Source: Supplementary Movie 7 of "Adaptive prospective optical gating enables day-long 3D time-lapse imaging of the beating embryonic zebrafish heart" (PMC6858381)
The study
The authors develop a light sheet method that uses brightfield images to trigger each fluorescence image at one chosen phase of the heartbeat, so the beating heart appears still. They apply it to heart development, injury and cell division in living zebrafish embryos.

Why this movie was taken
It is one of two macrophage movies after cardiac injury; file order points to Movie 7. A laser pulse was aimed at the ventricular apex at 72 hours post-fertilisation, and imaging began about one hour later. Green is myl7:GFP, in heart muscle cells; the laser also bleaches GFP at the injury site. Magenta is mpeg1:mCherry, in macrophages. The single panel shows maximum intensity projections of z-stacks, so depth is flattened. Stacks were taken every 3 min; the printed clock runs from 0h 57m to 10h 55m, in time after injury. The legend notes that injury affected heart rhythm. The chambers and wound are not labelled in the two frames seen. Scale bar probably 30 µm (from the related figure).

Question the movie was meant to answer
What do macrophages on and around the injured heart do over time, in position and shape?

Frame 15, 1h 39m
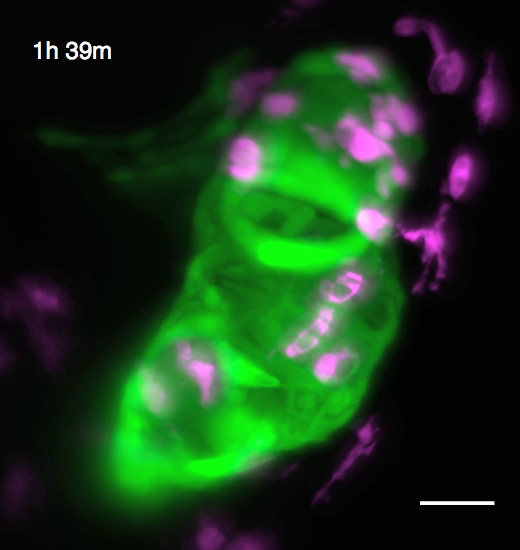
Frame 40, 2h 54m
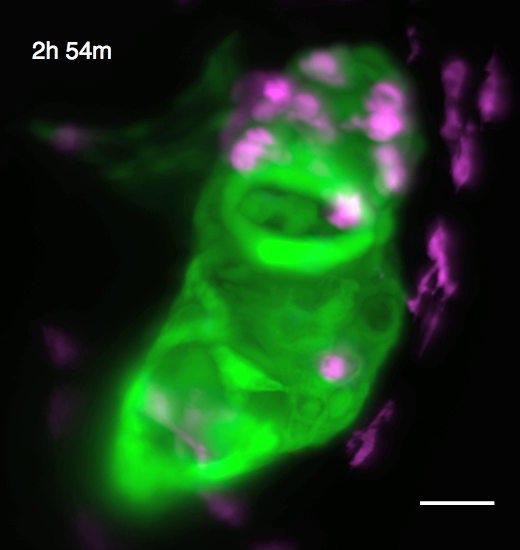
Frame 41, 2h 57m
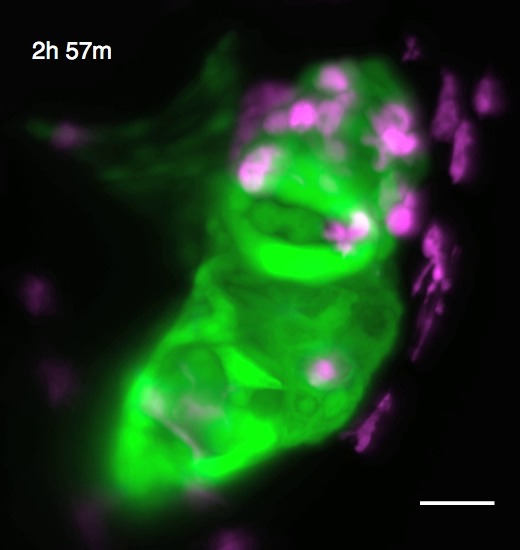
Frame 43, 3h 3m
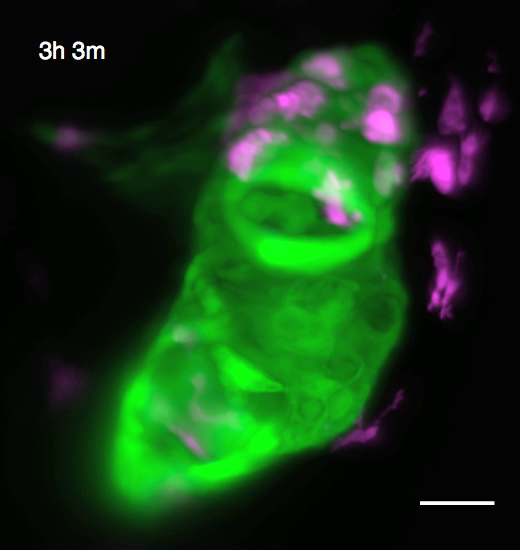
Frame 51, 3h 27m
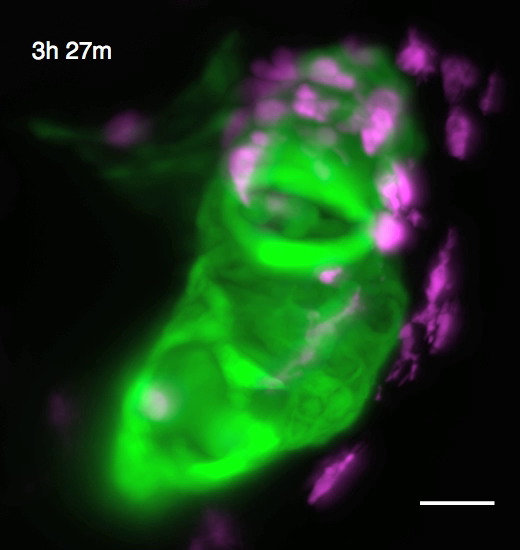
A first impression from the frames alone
Vacuolated macrophages recur at nearly the same spot hours apart. A macrophage with several rounded mCherry-poor compartments sits here from about 1h 39m to 2h 24m. After the site empties, another group with similar compartments occupies almost the same place relative to the muscle from about 5h 9m to 5h 48m. Non-vacuolated cells visit the same area again near 7h 45m and 9h 12m. The notes treat the two vacuolated episodes separately. Recurrence at a fixed site suggests a local source of material to ingest, or a local space that makes macrophages swell or spread, and it lies away from the presumed wound. Macrophages can form large phagosomes or macropinosomes, but cargo is not visible here. That this spot is a clearance site is inference.

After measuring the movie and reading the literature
Bubble-filled macrophages twice stop at one heart spot
In one injured zebrafish heart, macrophages with round dark compartments occupied nearly the same spot on two occasions about three and a half hours apart, and in one of the two visits similar compartments were already visible before arrival, so the spot is not shown to be where they fill up.

Two limits come first. The movie is a projection of one larva, so it cannot show what the dark compartments contain or prove that they are internal, and I could not test recurrence elsewhere: Movie 6 is too crowded and no sham macrophage movie is listed.

Macrophages clearing dead material often look bubbly, because engulfed bodies exclude cytoplasmic dye. The first reader saw such cells at one flank site, hours apart, and suggested a local source of material. The recurrence is there; the source is not supported.

From about 1h 39m a macrophage with large compartments sits below the slit's corner, beside a GFP-poor pocket, until frame 36. From about 5h 3m a second vacuolated group occupies the same place until frame 100. Registered to the muscle, the two centres are 6.3 µm apart. Of 34 detected lower-lobe compartments, 22 lie within 12 µm of the site, against 9% of macrophage detections. These come almost wholly from two visits, and arbitrary positions hours apart coincide this closely in 7.6% of draws. Later visitors are blurred and uninformative.

What happened before arrival matters most. In visit 1, rings are visible at frames 6-7 and a large compartment at frames 13-14, some 34-42 µm from the site; the cells then stretch towards it and arrive compartment-filled. This is by eye: the detector flagged nothing at frames 6-14, although it also missed plain rings at frame 16. Cell identity is inferred in a small crowd. In visit 2 the large compartment becomes clear only on site, so local filling is possible there. The count is thus one visit against a local source and one compatible with it. A third vacuolated group lies 29-39 µm away.

The most economical account is that macrophages loaded at least partly elsewhere settle or pass here, perhaps by coincidence. Green inside compartments matches their rims, which says little under overlying muscle.

One feature deserves a check. In both visits the vacuolated cell dwindles before it is lost. The first decline is uneven, a steady neighbour vanished in a single interval, and the faint blobs beside the second cell predate its fading. Degeneration and departure from the imaged depth are not separated.

The paper's Fig. 4e,f shows related shape changes on this flank without discussing compartments. Vacuolated macrophages after engulfment are known in Drosophila. Unprojected stacks, cargo labels and more larvae are needed.

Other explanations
The rivals overlap; probabilities need not sum to 1.

1. Local source at the site. 20%. For: enrichment, and late appearance of the large compartment in visit 2. Against: compartments before arrival in visit 1. Green in holes equals green in rims (+0.9 ± 3.3 grey levels), while holes exceed a wider ring by 5.7 ± 7.9. Neither is decisive, because muscle overlies the cells in projection.

2. Vacuolated macrophages degenerate at the site. 15%. For: in visit 1 a fixed window fell, unevenly, from 389k (frame 22) to 147k (36), 20k (37) and under 1k (38), while a neighbour stayed at about 111-166k. In visit 2 the component fell from 406k to 270k over frames 84-90. A faint, nearly stationary cluster of blobs sits alongside to about frame 150. Against: the visit 1 decline is not steady (163k at frame 31, 266k at 32, 105k at 34, 153k at 35); the neighbour itself vanished in one 3-min interval (frames 42-43); the cluster is already present at frames 80-82, before the second cell fades; no death marker. Departure from the imaged depth fits equally.

3. Gaps between processes or overlapping cells. 5% as a full account; likely for the arch-shaped hole at frames 113-116 and for frame 68.

4. Chance revisit, helped by good focus. 30%. Two visits only and 7.6% for an arbitrary pair. Focus was not tested against depth. Compatible with the best reading.

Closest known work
Nearest in kind: PMC7428013 (opened by keyword). Drosophila macrophages become vacuolated with engulfed apoptotic cells, and vacuoles are scored as exclusion of cytoplasmic GFP. Same appearance and readout; differs in organism and setting, and cargo was stained there.

Nearest in setting: PMC7604347 (opened by keyword). Injured larval zebrafish heart, heartbeat-synchronised imaging. Reports no notable neutrophil-macrophage interactions on the heart and very little neutrophil apoptosis or efferocytosis; no vacuoles in the passages returned.

PMC9616726 (opened by keyword): macrophages on the injured larval heart become spherical from 24 hpi. PMC8601713 (opened by keyword): same model, reverse migration of neutrophils, efferocytosis excluded under drug treatment. Neither returned a passage on vacuoles.

PMC4553390 (title and opening only): zebrafish microglia engulf laser-killed neurons.

What is left as new: two visits by vacuolated macrophages to one flank site in one larva, with compartments before arrival in one of them.

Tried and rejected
Whole-window phase correlation gave near-zero shifts despite visible drift, and a gradient template jumped by about 10 px; both were replaced by masked bandpass NCC, which is itself weak after frame 97. The component tracker merged with a second bright cell from frame 91, so later values were dropped. A sharp-cells-only coincidence rate of 39% goes against the site being special, but it is circular because the visits dominate that sample. The site's 99.9th percentile occupancy is dominated by the visits in the same way; a resting cell gives an equal peak elsewhere. Movie 6 hole detection gave 514 candidates, mostly gaps in those inspected. The GFP-in-hole test was uninformative.

